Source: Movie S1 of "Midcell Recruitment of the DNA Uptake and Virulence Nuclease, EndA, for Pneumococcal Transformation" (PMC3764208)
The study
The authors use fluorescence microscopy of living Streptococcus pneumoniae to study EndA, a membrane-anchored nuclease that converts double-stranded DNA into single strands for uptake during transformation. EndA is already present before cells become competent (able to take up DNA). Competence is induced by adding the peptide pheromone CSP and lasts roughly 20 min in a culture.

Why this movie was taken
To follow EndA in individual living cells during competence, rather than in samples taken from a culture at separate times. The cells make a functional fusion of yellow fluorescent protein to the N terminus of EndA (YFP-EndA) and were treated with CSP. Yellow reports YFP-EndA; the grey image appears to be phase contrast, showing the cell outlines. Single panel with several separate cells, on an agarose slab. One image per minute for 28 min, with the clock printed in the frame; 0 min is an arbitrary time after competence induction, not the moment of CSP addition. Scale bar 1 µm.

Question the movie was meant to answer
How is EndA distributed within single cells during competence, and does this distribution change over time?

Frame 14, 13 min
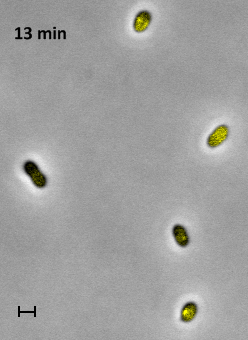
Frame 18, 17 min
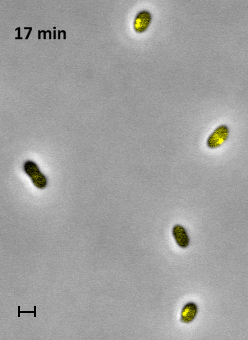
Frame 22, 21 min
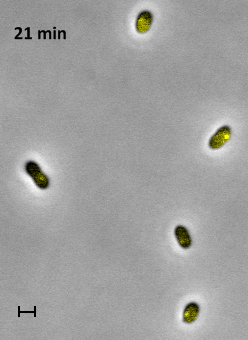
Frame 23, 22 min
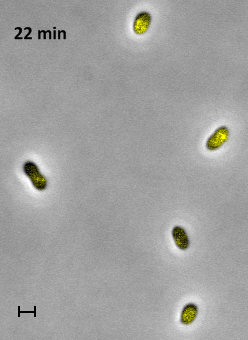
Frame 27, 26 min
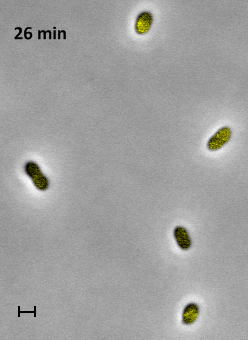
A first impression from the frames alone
An EndA cluster appears to travel along the flank from midcell toward a pole before dispersing. Seen: YFP-EndA has a compact focus at the midcell flank at 16-18 min, a band along that flank at 19 min, and a compact focus about 0.3 µm nearer a pole at 20-23 min, then nearly even signal by 25 min. Inference: the intermediate band on the same side supports sliding over independent clusters. The shift is too large for the slow elongation seen over the same interval, so growth alone does not carry it outward. Known: EndA works with a DNA receptor and channel. Inference: the whole uptake complex could be mobile, or EndA could be handed from one anchor to another; departure from midcell could mark the end of uptake.

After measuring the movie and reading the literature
EndA cluster changes place; travel not shown
In one of five competent pneumococci a bright patch of the DNA-cutting protein EndA sits at midcell for three minutes and then about 0.3 micrometres away on the same side, but the one image between the two shows no compact patch in transit, and the paper already reports that these patches vanish and re-form elsewhere.

EndA is a membrane nuclease that clusters for a few minutes at a time in competent pneumococci. Does one cluster in the brightest cell slide from midcell toward a pole? The deciding tests, imaging faster than once a minute or marking one cluster, cannot be run on this movie, so travel itself is untested. The count is one event in one of five cells.

What is seen: a focus sits on one flank near midcell at 16-18 min, and on the same flank about 0.3 µm away at 20-24 min, 3.6-7.1 robust SD above background (fits). By 25 min no compact focus remains there. Growth of about 0.1 µm is too small to carry it. The end point is about a third of the cell length from the pole.

The bridge is one image at 19 min. It contains more signal than no-focus simulations (amplitude 0.64 against 0.13-0.50), which favours the first reader. But a compact cluster of the usual brightness midway would have been clear, and is rejected; two weak spots at the old and new sites fit, and a dim midway spot is borderline. A single spot fits marginally better than two (R2 0.264 against 0.239), so this does not prove exchange. The focus is almost still on either side of that minute, which suits exchange between sites or a fast hop.

Relocation is common: 11 of 44 focus steps exceed 0.25 µm, in all five cells; 5 of 11 stay on the same flank and 5 go inward. Evidence for an outward bias is mixed. It is absent at the lenient threshold (12 outward, 8 inward; 0.011 +/- 0.015 µm), suggestive at the middle one (11 and 3; 0.034 +/- 0.017) and weak at the strictest (7 and 3; 0.021 +/- 0.022). Steps within a cell are not independent. A modest bias is therefore neither shown nor excluded.

The source paper has the general phenomenon: foci last a few minutes and sometimes re-form at a different position, citing Fig 1E and this movie. It reports poleward shift for ComEA but not EndA (Fig S4), and clustering that needs ComEA but not ComEC, ComGA or ComFA (Fig S2). The fusion is functional but can be expressed at several times the native-locus level (Fig S1). No DNA is followed here, so 'departure ends uptake' is untested. The nearest mobility work concerns B. subtilis.

Verdict: the change of position is confirmed in one cell, continuous travel is undecided, and fading with re-formation is more likely and already published. The obvious YFP-EndA/CFP-ComEA pair would not settle it, because YFP-EndA does not cluster in that strain.

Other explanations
(1) One cluster travels along the membrane, stretched or in a fast hop: about 18%. For: same flank, signal between the sites, similar fitted sigma before and after (about 1.9-2.3, then 1.4-2.4 px). Against: compact full-brightness transit at 19 min is rejected; stationary-jump-stationary.
(2) Directed outward movement marking the end of uptake: about 6%. Mixed evidence, depending on the focus threshold: at z >= 3.3, 12 outward vs 8 inward steps beyond 0.06 µm, mean 0.011 +/- 0.015 µm (n = 44); at z >= 3.8, 11 vs 3, mean 0.034 +/- 0.017 (n = 33); at z >= 4.3, 7 vs 3, mean 0.021 +/- 0.022 (n = 21). The z >= 3.8 result runs against my reading, so a modest outward bias is not excluded. Against it: five of 11 relocations go inward at z >= 3.3; no poleward EndA trend in the population (Fig S4B). No labelled DNA is mentioned for this movie, so the uptake link is untested.
(3) Carriage by growth or a splitting division ring: under 3%; length changes by about 0.1 µm only.
(4) Rolling or focus change: about 3%; axis stays at -45 to -49 degrees, and rolling would not give a long-axis shift.

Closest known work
PMC3764208 (opened, source) is nearest: same protein and movie, reports vanishing and re-forming at a new position, and poleward shift for ComEA but not EndA. What is left beyond it is only the possibility that one EndA cluster moves continuously, which is untested. PMC10564135 (opened in passages): B. subtilis model, ComEA and periplasmic DNA diffuse until captured by polar ComEC; different species. PMC8262900 (opened in passages): B. subtilis ComEA fixed or locally mobile during uptake; notes B. subtilis has no EndA. PMC7665891 (opened in passages): pneumococcal competence regulators at a pole, uptake actors cited at midcell; no EndA dynamics. PMC7350252 (opened in passages): pneumococcal time lapse of DprA-GFP foci; EndA only in a citation. PMC5696345 (opened in passages): competence division delay; no EndA dynamics found. PMC8923214 (ComEA/ComEC tracking) seen only as a citation; not available.

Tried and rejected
Growth carriage, frame duplication and drift rejected. A fixed-contrast detector found no foci at all, including obvious ones, so it failed its positive control and was discarded; replaced by one using each cell's own background, which recovers the visible foci. Template unmixing alone could not separate sliding from two sites, so simulations with this cell's noise were added; they reject only the compact full-brightness transit. My first statement of no outward bias was narrowed: it depends on threshold. Some weak peaks near cell ends are probably noise (e.g. brightest cell frames 27-28, cell A frames 28-29). Spot brightness not used, because of saturation. No EndA tracking study found in the open collection.

